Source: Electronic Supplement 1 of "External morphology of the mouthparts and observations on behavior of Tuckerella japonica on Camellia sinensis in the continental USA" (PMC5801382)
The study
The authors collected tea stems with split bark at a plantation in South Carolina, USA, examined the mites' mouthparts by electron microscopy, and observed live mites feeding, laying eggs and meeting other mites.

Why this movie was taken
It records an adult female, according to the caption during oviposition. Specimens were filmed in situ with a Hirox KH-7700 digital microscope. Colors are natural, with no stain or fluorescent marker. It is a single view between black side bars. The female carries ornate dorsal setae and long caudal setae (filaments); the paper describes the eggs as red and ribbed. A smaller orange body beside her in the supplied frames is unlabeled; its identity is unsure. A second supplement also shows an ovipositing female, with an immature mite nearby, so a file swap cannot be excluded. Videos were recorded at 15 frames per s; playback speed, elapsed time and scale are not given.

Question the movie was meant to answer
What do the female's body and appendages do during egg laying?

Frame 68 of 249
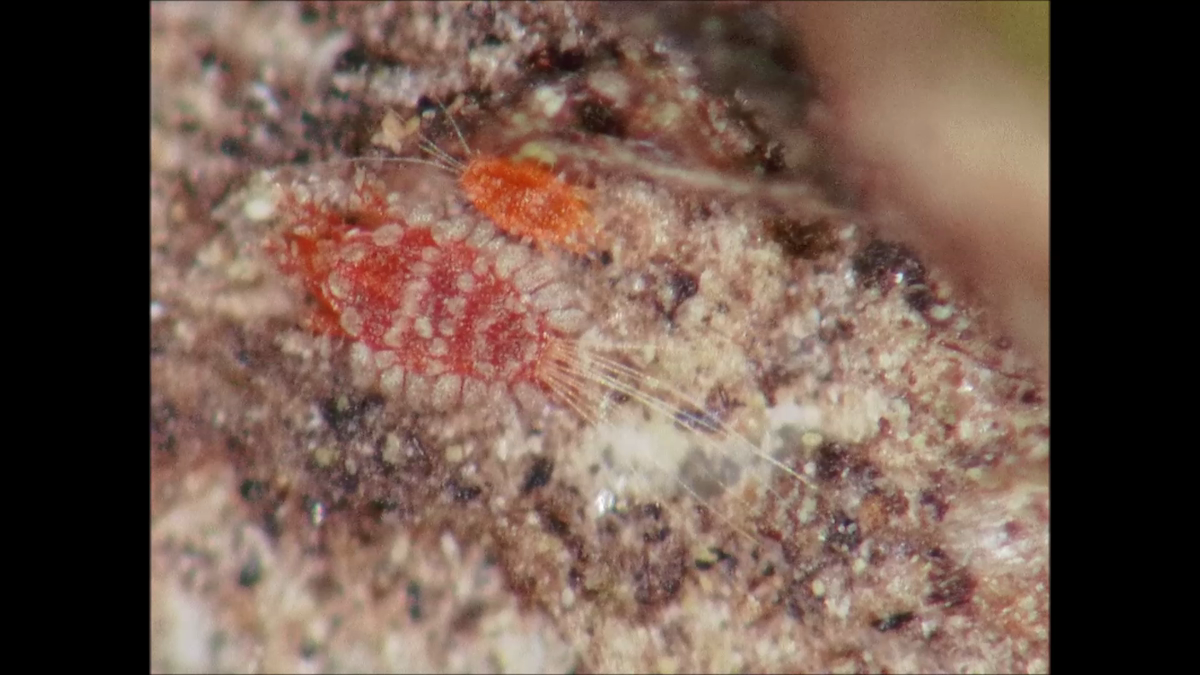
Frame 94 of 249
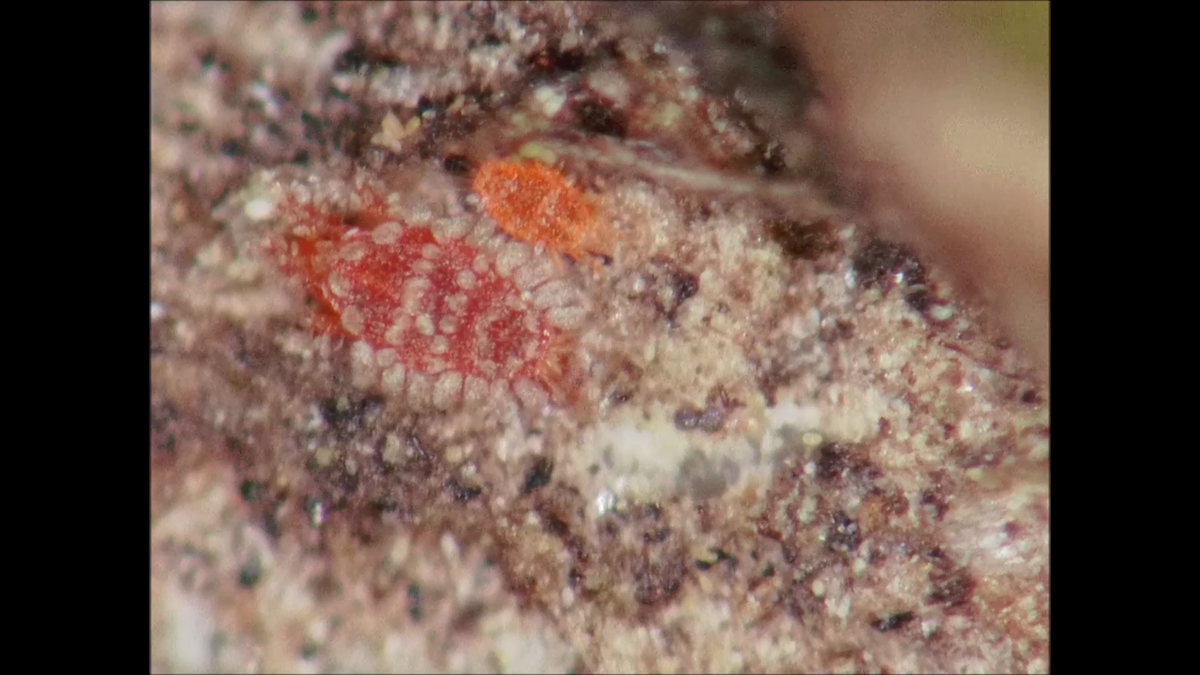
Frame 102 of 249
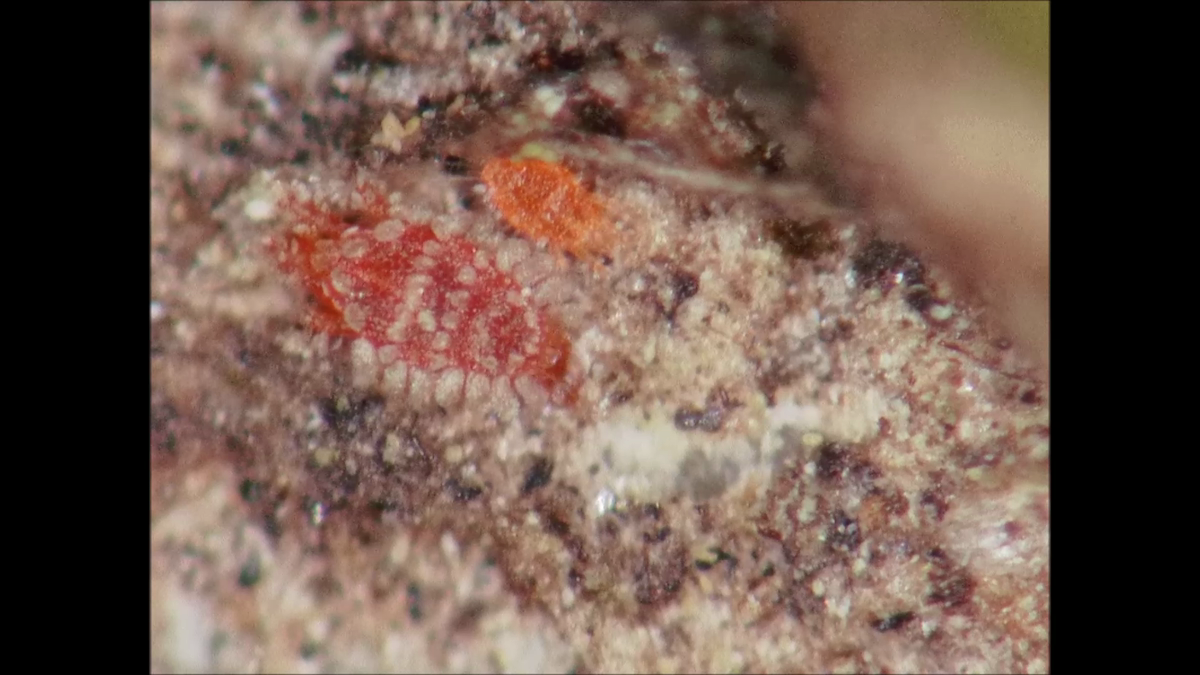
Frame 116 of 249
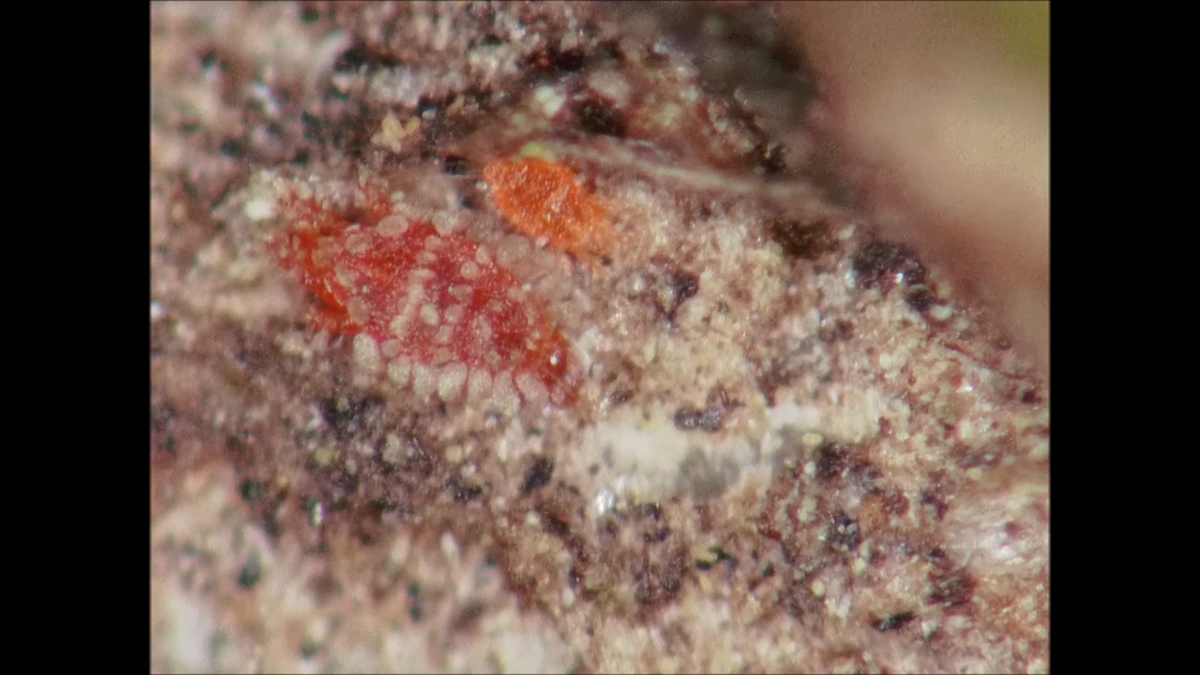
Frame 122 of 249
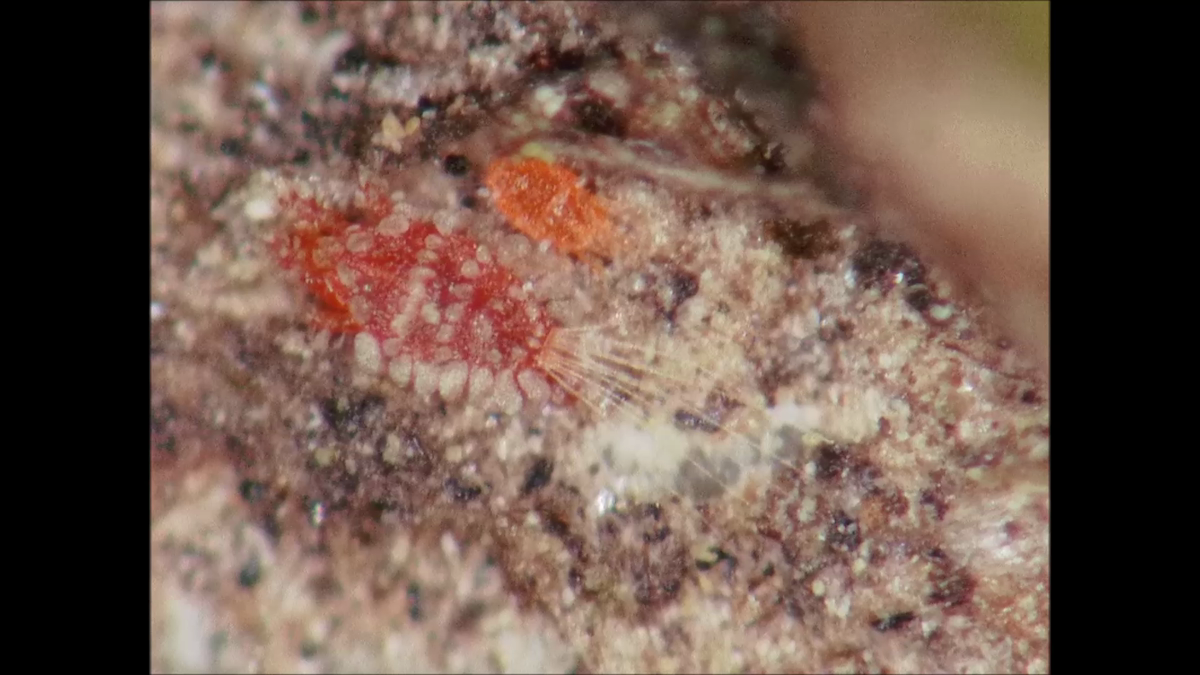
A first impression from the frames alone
The immature's filaments leave view one exposure before the female's. Seen: at frame 92 the immature's threads are almost gone while the female's fan is still in its resting position. At frame 94 hers has also collapsed to short bases. The notes give the study's second-supplement caption as describing the immature as responding to the female, so this order is the reverse. Inference: the immature may provoke the exchange, or one unseen touch may trigger both animals within about one exposure. This is a single onset, and the immature's threads were already getting harder to see from about frame 78, so focus or a slow lift could create part of the lead.

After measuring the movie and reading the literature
Young and adult mite flip tails nearly together
When a young peacock mite squeezes past an egg-laying female, both throw their long tail hairs up within about one video exposure of each other, and the movie is too slow to show who started.

What cannot be tested comes first. There is one encounter, no side view, no resolved contact and no high-speed record. The one extra test available, whether the young mite also leads later, did not support a consistent lead.

A young mite slides along the flank of an egg-laying female, and both suddenly lose their long tail hairs from view. The first reader saw the young mite's hairs go one exposure before hers. The authors describe the opposite: the female flips and the immature responds in kind. The clip matches that description although filed as Supplement 1; the other file shows an egg emerging, so files and captions seem exchanged.

Real exposures are the even frames; frame 91 is a re-encoded copy of 90. One step is about 67 ms at the stated 15 frames per s.

The young mite's hairs fade from the outer ends after about frame 82, as its rear edge moves 8 px. Inner pieces remain at 90, stubs at 92, nothing at 94. Contrast close behind its body falls from 16.6 at 88 to 9.0 at 92 and 4.0 at 94, although other radii are muddied by background. Global focus is constant, but the hairs may leave the focal plane as the body tilts.

The female's fan is 0.93 visible at 92 and 0.04 at 94. So the visible order is as reported. But she is not at rest at 92: her fan steps 0.21, 0.20 and 0.47 px at 88, 90 and 92, and her rear body 0.20, 0.27 and 0.57 px, against at most 0.12 px for background. Against reading this as her flip starting, she had stirred before without flipping, including a 0.69 px fan step at 52.

In a second episode the order reverses. At 128 her fan is gone (0.02) while the young mite's threads are still partly seen; they are gone at 130. The young mite therefore leads visibly in 1 of 2 such episodes, and each lead is a single exposure. Other losses happen in one animal alone.

My reading is a near-simultaneous first onset whose starter cannot be named. Touch, signalling and kinship are untested. The movie shows no delay that would support 'responded', and does not establish the reverse. The mutual flip is in the paper, and forward thrashing is older knowledge cited there. Figures 1, 2, 8 and 9 do not show the encounter. What remains is a caution about one clip.

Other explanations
1. The young mite truly starts first (about 0.2). For: short stubs at 92 while her fan is 0.93 visible; it stepped before she crept. Against: she is moving at 88-92; outer fading is ambiguous; at 128 the order is reversed.
2. The female starts first, as the paper says (about 0.15). For: fan and rear body shift from 88, before the inner stubs are lost; she leads visibly at 128. Against: the young mite's outer threads fade before 88 and all are gone by 94, so no visible reply delay; she also stirs without flipping.
These two and the unresolved near-simultaneous reading (0.65) add to one.
3. Modifier, not exclusive: focus or posture exaggerates the young mite's apparent lead (about 0.5). For: its threads were blurred in early frames and fading begins as it steps. Against: global focus is constant and the 90-94 loss is fast.
4. Encoding artefact making the lead (below 0.05): 91 adds only uniform noise, while 92-90 shows structured change in both animals.

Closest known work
PMC5801382 (opened) is the nearest: same encounter, both animals flip. It gives female first; what is left as new is only that its own video shows no resolvable female lead at the first onset. It cites Collyer 1969, Ochoa 1989 and Beard 2013 for forward thrashing as defence (not opened).
PMC9146881, Tuckerella pavoniformis (opened at search words): setal morphology in the passage found.
PMC5727145 and PMC4925686, T. japonica (opened at search words, no match for caudal or flip).
PMC3851527, Panonychus citri setae as defence against predators (abstract only): setal defence, no conspecific exchange.
No paper timing a tuckerellid flip was found in four searches.

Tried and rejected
Frame 91 as an extra exposure: rejected, uniform noise. Microscope refocus: rejected, flat sharpness. 'Female at rest at 92': rejected, she is displaced. Arc contrast at all radii as the thread measure: rejected, contaminated by background. Strip residual for the young mite's threads: declines slowly with body motion over 80-116 (10.5 to 2.5), so it was used only for the brief changes at 118-130, checked by eye. A stable lead in later episodes: not found. The young mite also loses threads alone at 118 (female already hidden) and at 122 (female showing), and the female alone at 98. Replication in MOESM2: not testable.

